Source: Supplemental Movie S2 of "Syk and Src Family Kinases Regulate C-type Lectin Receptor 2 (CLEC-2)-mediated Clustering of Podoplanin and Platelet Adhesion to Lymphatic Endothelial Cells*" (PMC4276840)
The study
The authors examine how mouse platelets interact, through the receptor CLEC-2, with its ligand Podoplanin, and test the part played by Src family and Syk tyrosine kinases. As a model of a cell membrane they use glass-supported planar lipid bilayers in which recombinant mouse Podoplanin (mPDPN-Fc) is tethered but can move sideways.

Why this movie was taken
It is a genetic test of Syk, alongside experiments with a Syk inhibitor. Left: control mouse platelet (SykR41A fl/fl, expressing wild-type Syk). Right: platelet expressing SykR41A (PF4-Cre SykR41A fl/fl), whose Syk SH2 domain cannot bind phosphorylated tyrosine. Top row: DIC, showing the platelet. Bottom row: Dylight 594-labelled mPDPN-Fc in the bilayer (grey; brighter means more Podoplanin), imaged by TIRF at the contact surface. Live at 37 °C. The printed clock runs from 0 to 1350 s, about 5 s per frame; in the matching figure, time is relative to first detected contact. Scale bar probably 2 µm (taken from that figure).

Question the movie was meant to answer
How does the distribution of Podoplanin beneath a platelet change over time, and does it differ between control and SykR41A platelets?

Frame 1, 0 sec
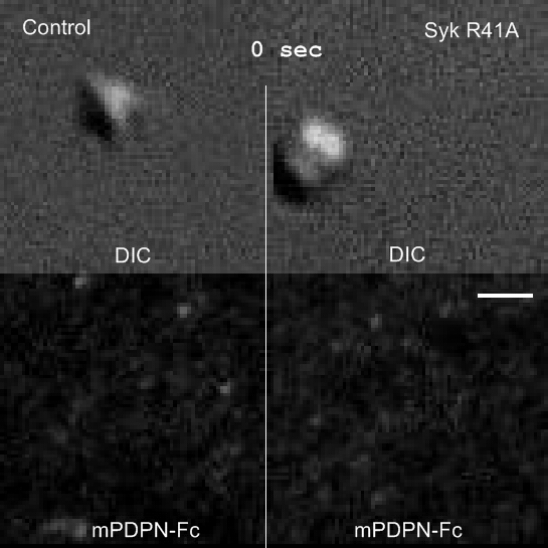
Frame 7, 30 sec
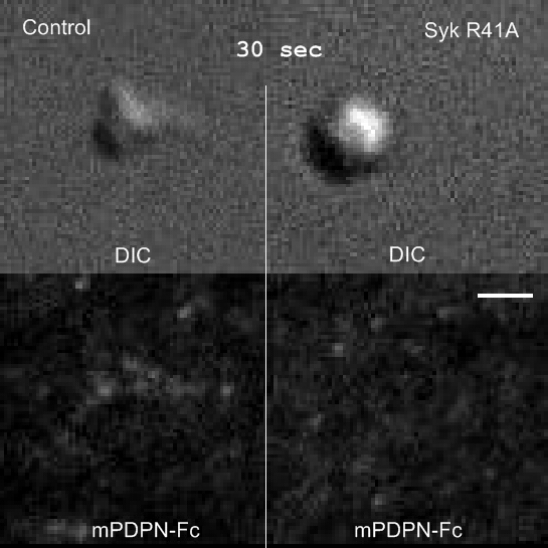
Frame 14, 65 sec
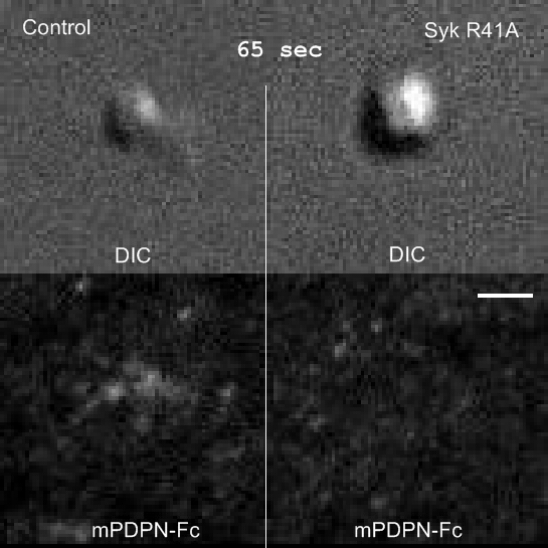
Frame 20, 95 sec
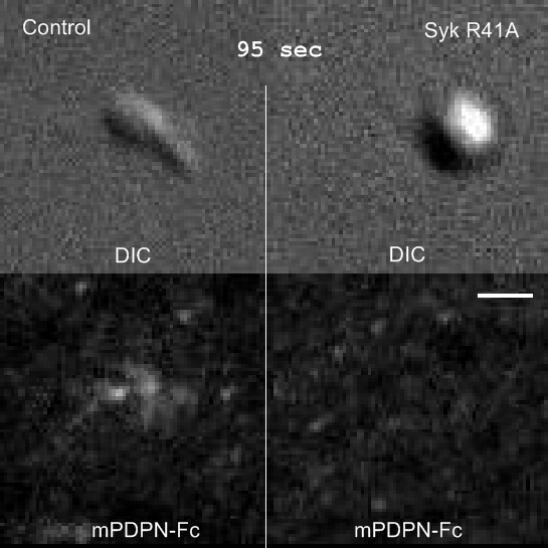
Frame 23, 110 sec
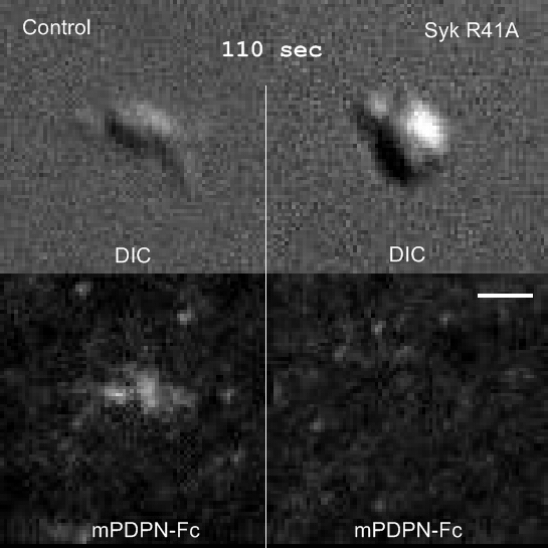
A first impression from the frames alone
The R41A crescent may wrap around a Podoplanin-poor bilayer patch present before the platelet attached. Seen: at clock 0 the mPDPN-Fc field on the mutant side has a distinctly dark area, roughly 1 µm wide, near where the platelet later settles, and it is still suggested at about 115-150 s. Shifted by eye with the drift of the background spots, it falls within about 1 µm of the dark notch between the knob, the faint arc and the far arm of the crescent (about 730-1350 s). Inference: the mutant's uneven outline, which the notes treat as possibly Syk-related, could partly be a template left by a bilayer defect or ligand-poor zone. The crescent and the faint arc may border it because receptors cannot capture ligand there. This is a non-genetic explanation of the most striking shape difference in the pair. The match is by eye, and compression noise makes dark areas uncertain.

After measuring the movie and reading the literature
Podoplanin-poor patch lies beside mutant crescent's faint edge
In the one mutant platelet filmed, a patch of artificial membrane poor in Podoplanin was present before landing and lies at the mouth of the final crescent; it does not occupy the hollow of the bright crescent, and whether it shaped the faint edge is untested.

What cannot be tested comes first. There is one R41A platelet, one crescent and one patch; there is no lipid dye or actin label, and DIC-to-TIRF alignment is unverified. Whether the patch shaped the cluster is therefore untested.

What is seen is solid. Before the platelet attached, its bilayer held a patch poor in labelled Podoplanin, about 1.8 µm2, the darkest feature of the panel and darker than its surroundings in 7 of 7 time bins of the first 36 frames. It moves with immobile bilayer spots, so it belongs to bilayer or glass.

The crescent borders it only at the faint level. From frame 111 the notch of the low-intensity outline (levels 45-60) lies within about 1 µm of the patch centre. Compared with 72 rotated positions, the patch ranks 1-4 in 12 of 16 block-by-level tests. This is fragile: with the dark core alone it is 1 of 16, there is no match before frame 111, and none at levels of 80 or more. The 1-of-72 result at level 60 should not be read alone.

The bright crescent is not explained. Its hollow is centred 1.5-1.8 µm from the patch centre, shares no pixel with it, and lay on ordinary bilayer (28-30, field 25). It gained Podoplanin about six-fold, less than knob and arm but without net loss. Knob and arm began in an early streak that did not touch the patch.

Nor is the patch closed. It rose from 11 to 35, and 2 of 2 small dark areas beneath the cluster filled to 130 and 202. In most distance bands the patch gained more than other bilayer, though in a few, such as 12-20 px from the bright edge late on, it gained less. Glow or ligand on the platelet above could contribute.

My reading: uneven consolidation from separate capture sites best explains the bright shape; the patch may keep part of the faint rim dim (about 0.4) and is unlikely to cause the bright crescent (about 0.08). The control settled away from its own dark area, and 0 of 2 platelets in Movie S1 form a crescent, so genotype and substrate cannot be separated.

The paper does not mention bilayer unevenness or outline shape; its claim concerns time to one cluster, which this does not challenge. Engineered barriers that reshape receptor clusters on bilayers are known, as is platelet guidance by patterned ligand. The practical point is small: check the bilayer before contact before reading the faint edge as a Syk effect.

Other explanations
1. Patch is a bystander; crescent is uneven consolidation. For: bright bay on normal bilayer, filling from the start; rotation match weak or absent for the core, at early times and at bright levels; curved CLEC-2 groups are also seen by eye in Figure 10 (region 2) in wild-type platelets on immobile Podoplanin, a different assay. Against: steady nearness of the faint notch after frame 111. About 0.5.
2. Physical hole or debris blocking transport. Against: three-fold rise in the patch, no pile-up of bright signal on its border. Not excluded: glow from the cluster, or ligand on the platelet above, could give that rise. About 0.1.
3. Compression or display artefact: rejected for the patch (7 of 7 bins, drifts with spots).
4. Shadow of the platelet: rejected for the early patch, which precedes contact.
5. Genotype effect on outline: cannot be separated, 1 platelet per genotype. The control settled away from its own dark area (2185 px near (34,334)), so it did not test the idea.

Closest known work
Nearest: PMC2912367 (opened): chromium lines act as diffusion barriers in a supported bilayer and hold back T-cell receptor clusters. Same: substrate features alter cluster patterns on a mobile-ligand bilayer. Differs: engineered lines, T cells, a true barrier.
PMC3197646 (opened): platelets follow protein micropatterns yet span gaps up to 4-5 µm. Same: ligand-free areas guide platelets, and small gaps can be bridged. Differs: immobile ligand, cell outline rather than ligand clusters.
PMC2872981 (opened): warns that disturbance can give defective bilayers; no effect on clusters in the passages read.
PMC12993941 (not opened, abstract): immobile ICAM1 disrupts centralisation of T-cell receptor clusters.
Left as new: only that an accidental ligand-poor patch sits beside one platelet's Podoplanin cluster; no paper found on this.

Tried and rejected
A check failed on an import; a check stopped on its last track. Checks used a wrong panel top, and a check a wrong scale-bar mask that put false black strips beside the patch; redone in a check, and geometry comes from checks. Patch as the hollow of the bright crescent: rejected (zero overlap). Patch as an absolute barrier: not supported (three-fold rise). The single 1-of-72 rotation result proved sensitive to patch definition, time and level, so its weight was cut. In a check not every band favoured filling: 12-20 px from the level-128 edge the patch gained less than other bilayer (11.5 against 18.5 in frames 211-271; 18.3 against 19.3 in 151-190), as it did at 30-40 px from the level-60 edge in frames 81-110 (3.9 against 4.3). Left and right drift agree closely (sd of difference 0.75 and 1.15 px), suggesting one field or shared stage drift; not pursued. Movie S1 early contours include labels and scale bar, so only late values were used.

